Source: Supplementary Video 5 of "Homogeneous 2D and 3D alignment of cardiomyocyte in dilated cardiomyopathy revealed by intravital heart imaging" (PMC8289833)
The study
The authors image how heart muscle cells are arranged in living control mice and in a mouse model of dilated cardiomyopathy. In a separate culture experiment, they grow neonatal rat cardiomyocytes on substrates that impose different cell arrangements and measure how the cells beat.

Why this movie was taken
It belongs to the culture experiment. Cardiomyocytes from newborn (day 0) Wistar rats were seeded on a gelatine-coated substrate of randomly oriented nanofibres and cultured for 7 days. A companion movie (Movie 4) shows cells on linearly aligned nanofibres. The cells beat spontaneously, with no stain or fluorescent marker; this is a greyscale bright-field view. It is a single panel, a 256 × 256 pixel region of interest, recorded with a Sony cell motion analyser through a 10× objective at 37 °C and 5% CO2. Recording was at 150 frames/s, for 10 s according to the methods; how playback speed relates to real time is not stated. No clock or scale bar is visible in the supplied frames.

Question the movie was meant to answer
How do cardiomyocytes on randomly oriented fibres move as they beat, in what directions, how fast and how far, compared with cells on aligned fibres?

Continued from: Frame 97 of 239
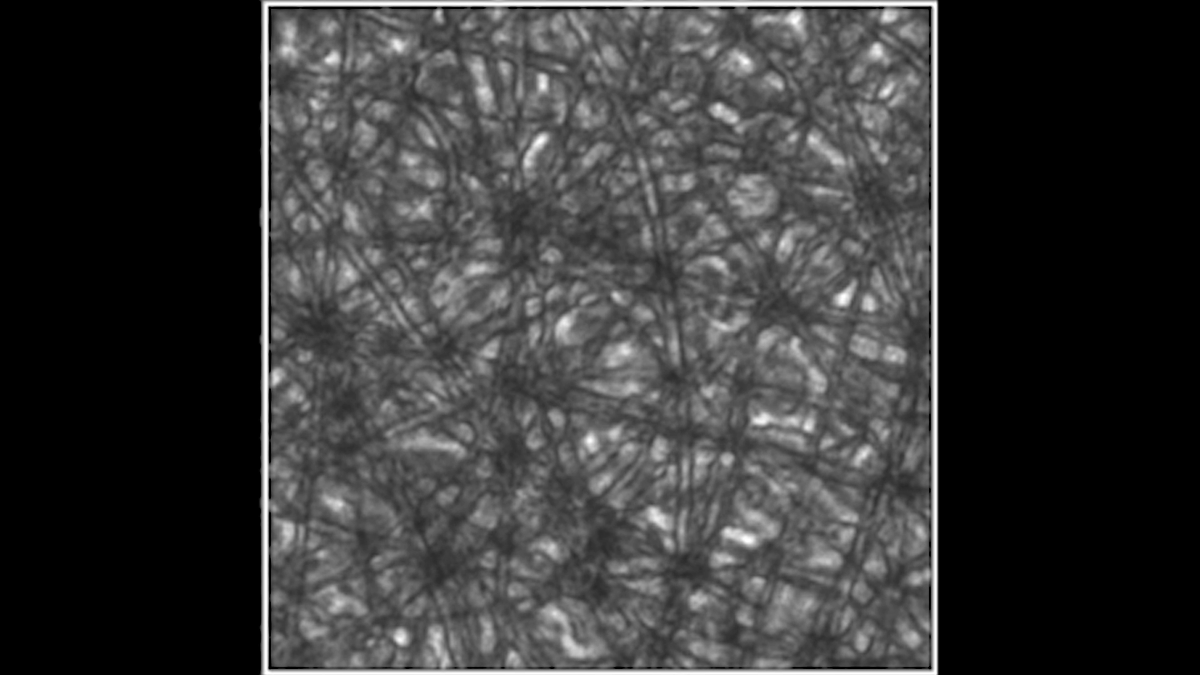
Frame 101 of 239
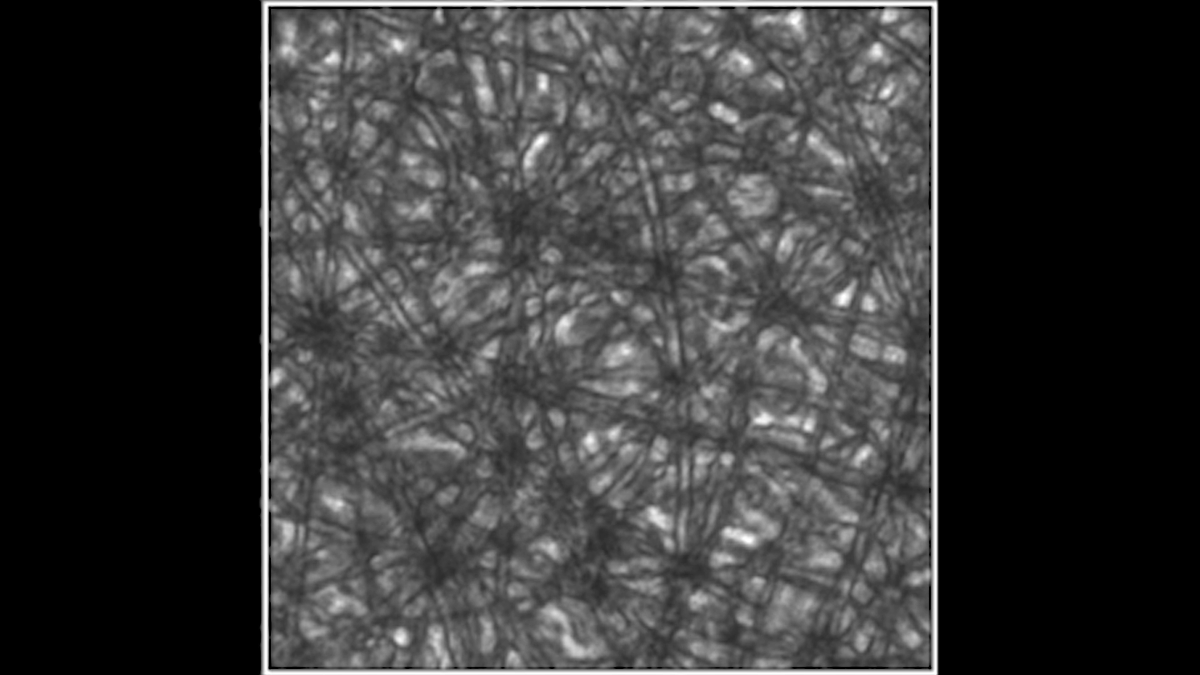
The contraction reaches its peak and the cells are just starting to let go. The deformation grows slightly to a maximum at about frame 99, and by frame 101 roughly a tenth of it is already lost across the sheet. Around the upper left node, the bright star patch, the dimmed rounded body and the redrawn streaks in the large oval body are still close to their contracted shapes, and the lower right cells are contracted too.

Cross-bridge force is probably near its maximum here, balanced by stretched neighbours and fibres, while calcium has begun to fall. The peak deformation matches the first beat's within about 1%, which supports a stereotyped twitch rather than random drift. The peak passes with little hold: the whole interval is about 13 ms at the full camera rate, or 170 ms if the movie spans 10 s.

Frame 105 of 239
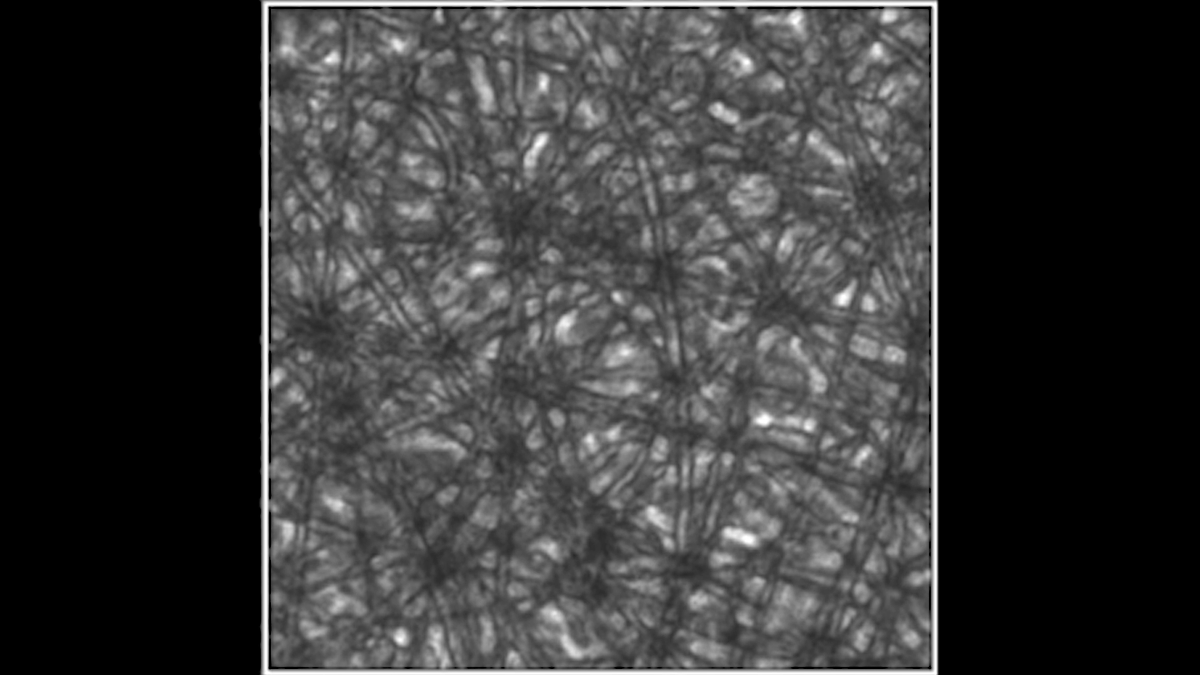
The cells across the sheet relax, and lose most of the deformation within this interval. About half is left by frame 103 and a fifth by frame 105. Around the upper left node, the rounded body up and to the right brightens and becomes compact again, the star patch flattens back into a band, the curved strand becomes more continuous and the large oval body's streaks split into patches. The lower right cells recover a little sooner than those along the upper edge, as they did in the first beat.

SERCA and the sodium-calcium exchanger have probably lowered calcium enough for many cross-bridges to detach, while stretched fibres and neighbours restore shape. Unequal release could mean that cells clear calcium at different rates or carry different loads. Both beats began to let go about 6 frames after their first visible movement, about 20 ms at the full camera rate or 250 ms if the movie spans 10 s. Relaxation still looks slightly unfinished.

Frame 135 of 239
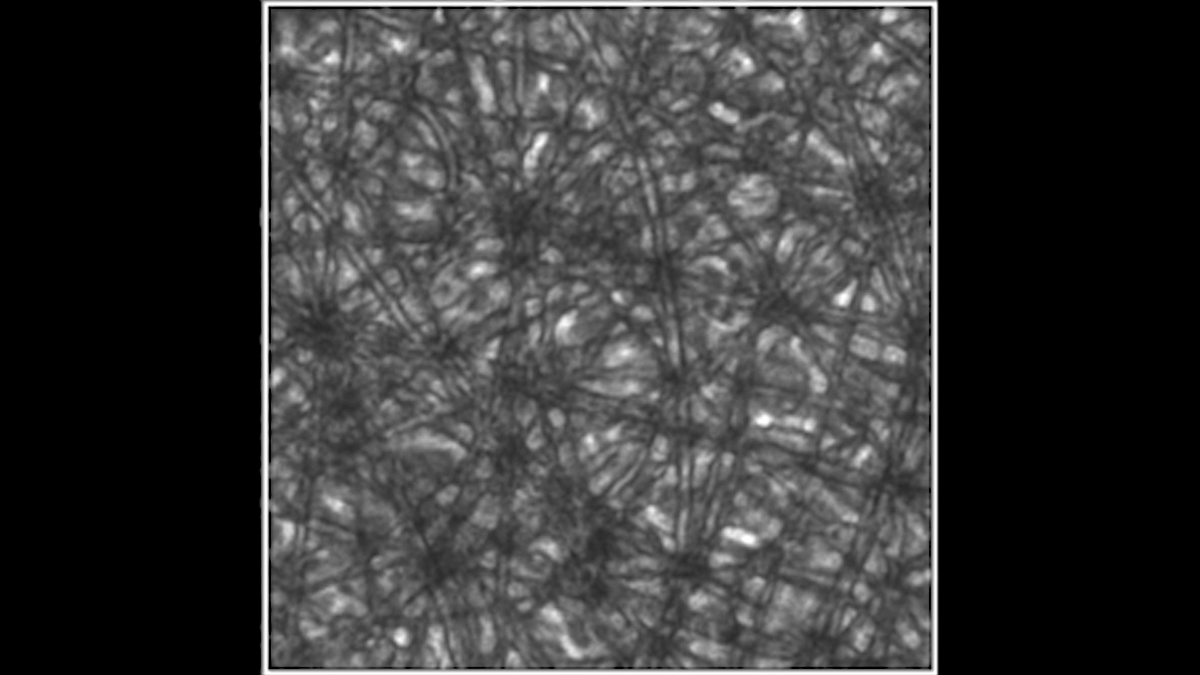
The cells finish relaxing early in this interval, then enter diastole again. By frame 110 the split patches in the large oval body have rejoined into smoother streaks around its dark spot, the same final step that ended the first beat. From there to frame 135 the oval body, curved strand, flattened band and node differ only by flicker, apart from a trace of late relaxation, and the lower right stays equally still.

The second return to the same resting shape confirms it as the relaxed reference and the long pauses as rest. The deformation is therefore elastic, with stretched attachments probably restoring shape once calcium is cleared and cross-bridges detach. The whole twitch takes about 16 frames, roughly 0.05 s at the full camera rate or 0.7 s if the movie spans 10 s. A neonatal rat twitch of only 0.05 s would be unusually brief, so this probably isn't every camera frame. If the 78-frame rhythm holds, the next beat should start near frame 172.

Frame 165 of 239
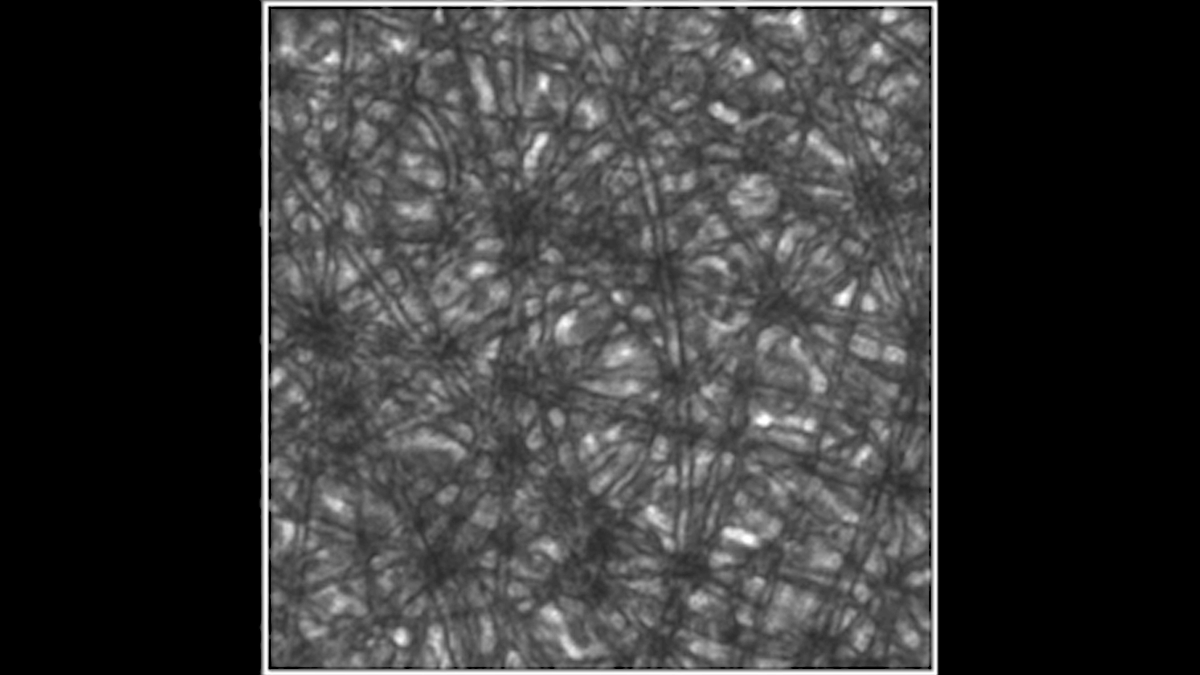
The sheet stays in diastole throughout, with no visible pull anywhere. The large oval body, the flattened band and the curved strand near the upper left node keep their relaxed shapes, and the rounded, streaked body, dark node and long paired strands in the centre and upper right differ only by flicker.

Rest has now lasted about 55 frames, roughly 0.18 s at the full camera rate or 2.3 s if the movie spans 10 s. The absence of slow creep suggests that resting tension and the stretch of attachments are balanced. I also see no local twitching of the kind that spontaneous calcium waves can cause, though small waves could be missed without a calcium dye. Calcium is probably low while the pacing cells drift toward threshold. Rest fills about four-fifths of the 78-frame cycle, and this silence remains consistent with a next beat near frame 172.

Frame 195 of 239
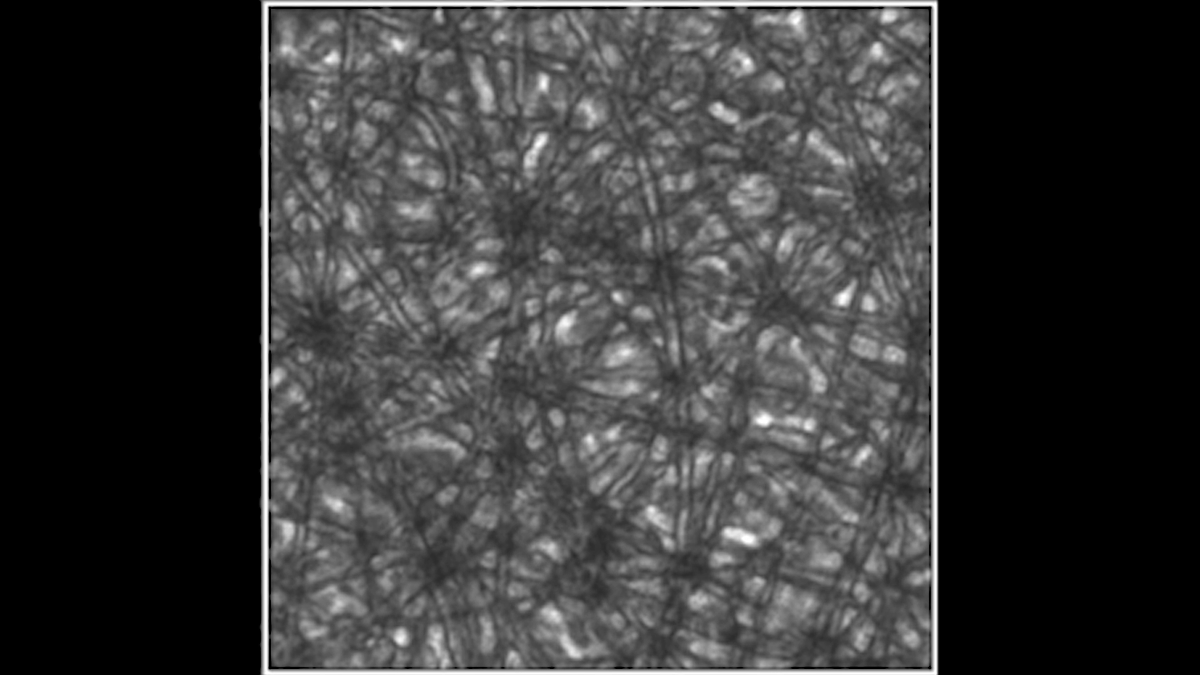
The sheet stays in diastole, and the beat I expected near frame 172 does not come. The large oval body, flattened band and curved strand around the upper left node keep their relaxed shapes, and the cells around the dark node in the right half also stay still. A twitch of about 16 frames would have been hard to miss here, so my 78-frame rhythm, drawn from a single interval, was too confident.

At least 100 frames have now passed since the last onset, about 0.33 s at the full camera rate or 4.2 s if the movie spans 10 s. Spontaneous intervals also vary from beat to beat in other cardiomyocyte cultures, including neonatal rat monolayers [PMC9541716], and in neonatal cells membrane currents, calcium handling and coupling all contribute [PMC5943481]. Probably the pacing cells reached threshold late, or an impulse started elsewhere and failed to enter this patch. Without a voltage or calcium signal I can't tell these apart. The unchanged resting shape shows no sustained contracture.

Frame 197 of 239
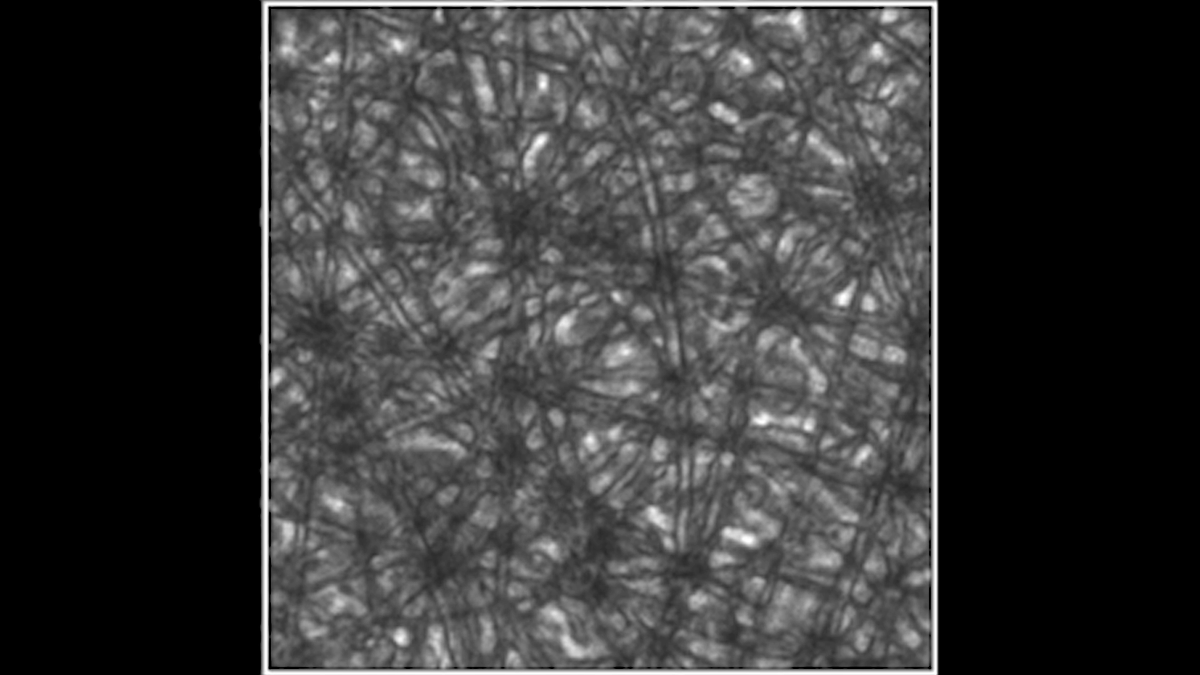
The resting sheet fires its third beat, and its cells shorten again. Between these two frames the flattened band left of the upper left node turns back into a star, the rod-like body above it lengthens, and the rounded body up and to the right dims and loses its compact shape. The streaks in the large oval body are redrawn, and the lower right cells contract in the same step, while the nodes and long strands barely travel. The same local deformations at each upstroke suggest that myofibril layout and fixed attachments set the pattern.

This onset comes about 102 frames after the last, against 78 before: roughly 0.34 s at the full camera rate, or 4.3 s if the movie spans 10 s. A blocked impulse from a regular pacemaker should have delayed the beat to near 156 frames, so slower depolarisation of the pacing cells is now more likely than failed entry. That all parts of the field start together again favours a shared trigger.

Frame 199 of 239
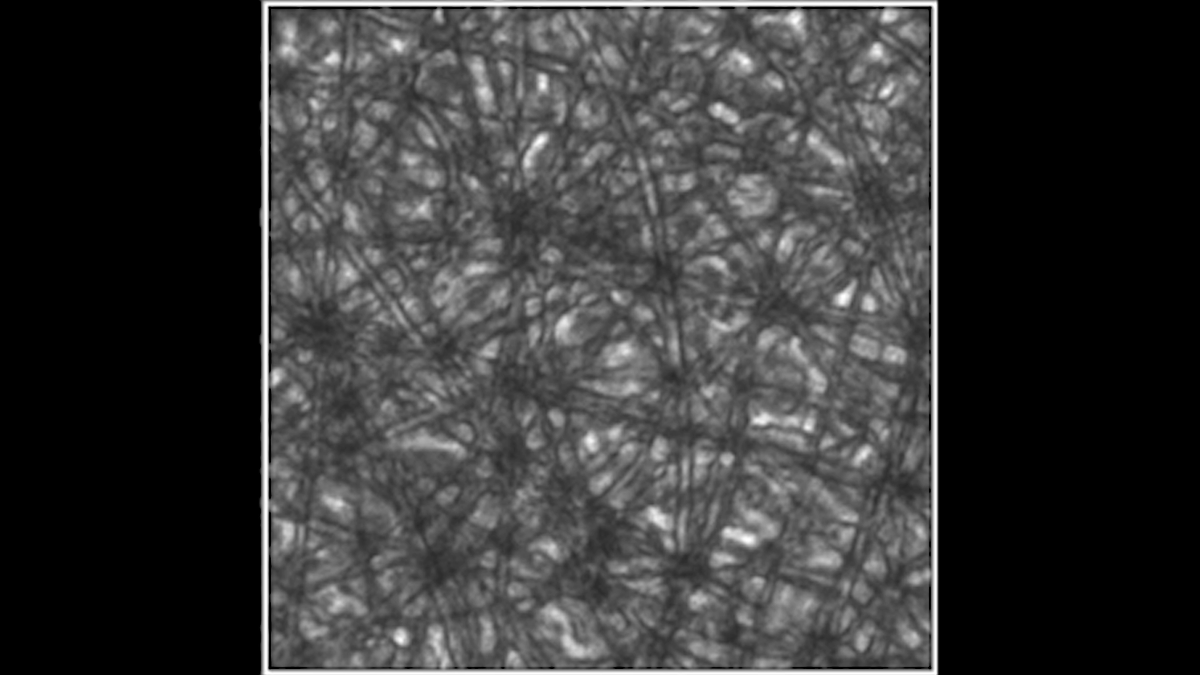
The cells across the sheet are still shortening, so the third beat's upstroke continues past its first step, as the second beat's did. The star patch left of the upper left node sharpens, the rounded body up and to the right of the node dims further, and the elongated body beneath it becomes a more continuous band. The streaks in the large oval body are redrawn around a darker centre, the lower right cells pull further in step, and the nodes and long strands stay anchored.

Calcium is probably still high and cross-bridges are still adding force. In adult rat heart muscle, a longer rest often strengthens the next beat because the sarcoplasmic reticulum stores more calcium. Here, after 102 frames rather than 78, the deformation is about the same as at the second beat's peak, though shape alone can't measure force. The sarcoplasmic reticulum is sparse in neonatal small-animal heart muscle [PMC11432613], so such cells may show less of that effect, or the attachments may limit visible movement.

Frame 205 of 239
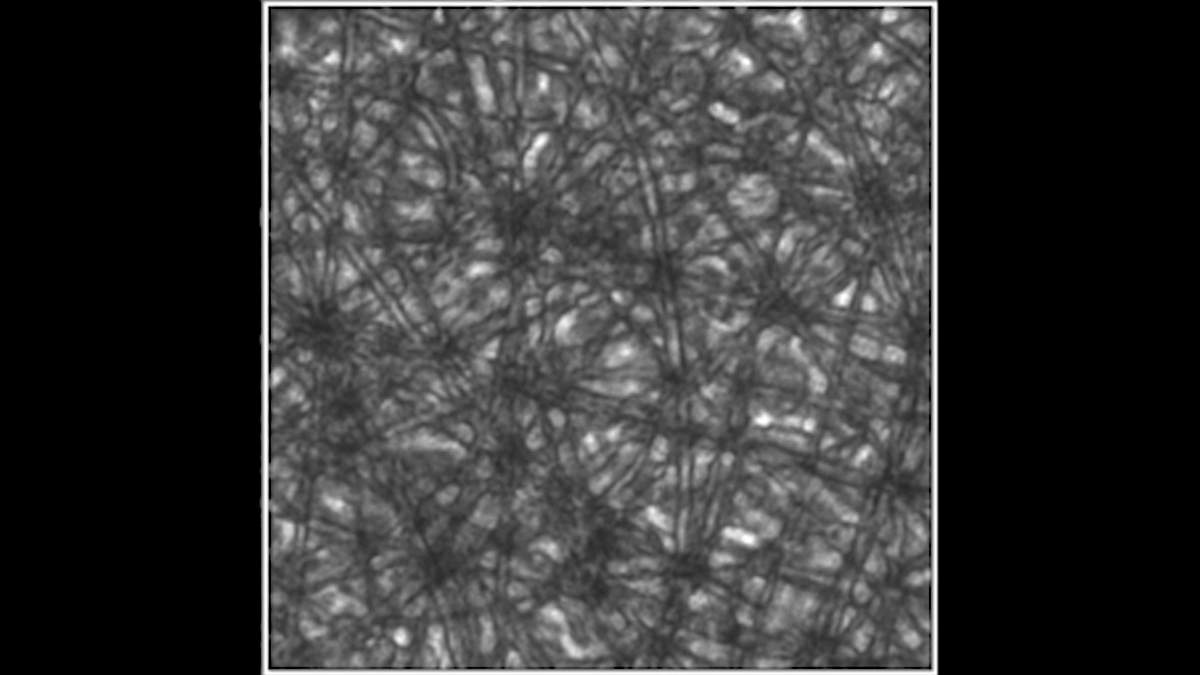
The cells pass the peak of the contraction and then let go of more than half of it. The deformation is greatest near frame 201, a fifth is already lost by frame 203, and about 60% by frame 205. The star patch left of the upper left node is softening back toward a band, and the curved strand above it is more continuous. The streaks in the large oval body are breaking into separate patches, one of them brighter. The lower right cells release with them, slightly ahead, and the nodes and long strands stay anchored.

Falling calcium, taken up mostly by SERCA, is probably letting cross-bridges detach while stretched attachments push the cells back. Release starts about 6 frames after the first visible movement, as in both earlier beats, and the deformation again stays above half its peak for about 8 frames, although the preceding cycle was longer. That points to variable diastole, set by the pacing cells, with a fairly fixed twitch set by calcium handling and myofilaments. The oval body's streaks have not rejoined, so relaxation is unfinished.

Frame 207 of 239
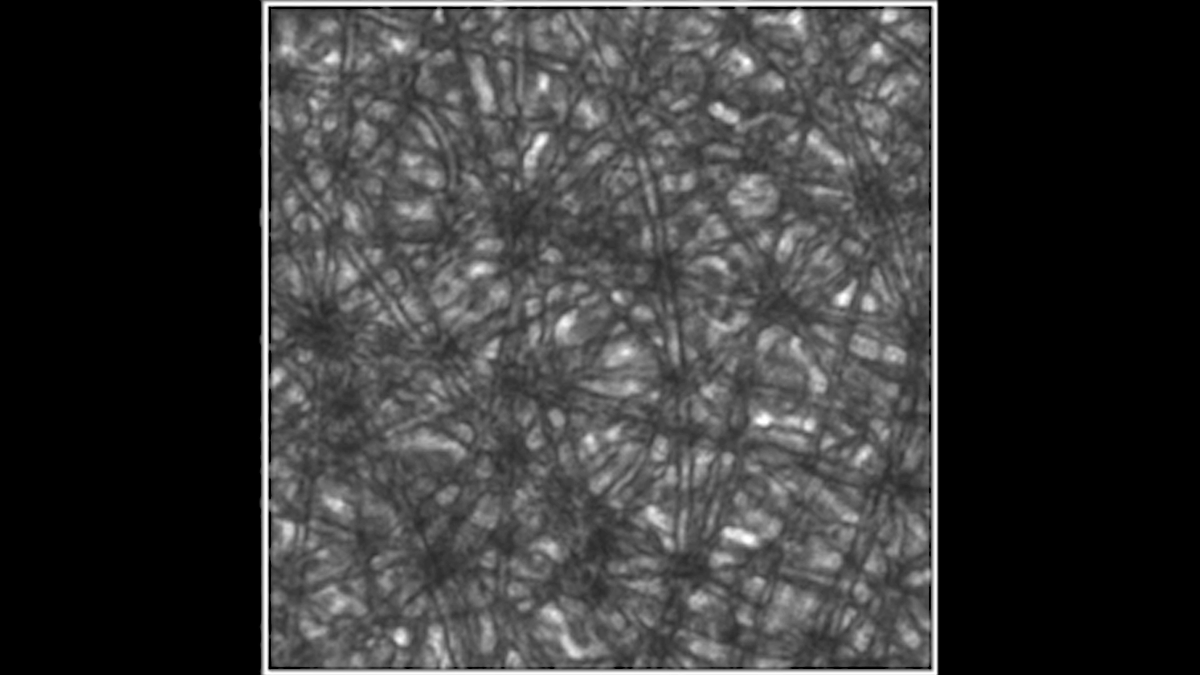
The cells across the sheet keep relaxing and are close to their resting shape, about 10 frames after this beat began; the remaining deformation falls from roughly two-fifths of the peak to a sixth. The separate patches in the large oval body are joining into smoother streaks around its dark spot, the step that ended both earlier twitches. The bright patch left of the upper left node flattens further into a band, the curved strand above it becomes more continuous, and the rounded body up and to the right brightens. The lower right cells recover to the same degree or slightly further, and the nodes and long strands keep their places.

The change is smaller than in the step just before, so recovery starts quickly and then tapers. That suits cross-bridges detaching progressively as SERCA and the sodium-calcium exchanger clear the remaining calcium, while the elastic pull of stretched attachments weakens as shape returns. The interval is 7 ms at the full camera rate, or 84 ms if the movie spans 10 s. Whether the cells have fully settled needs the next frames.

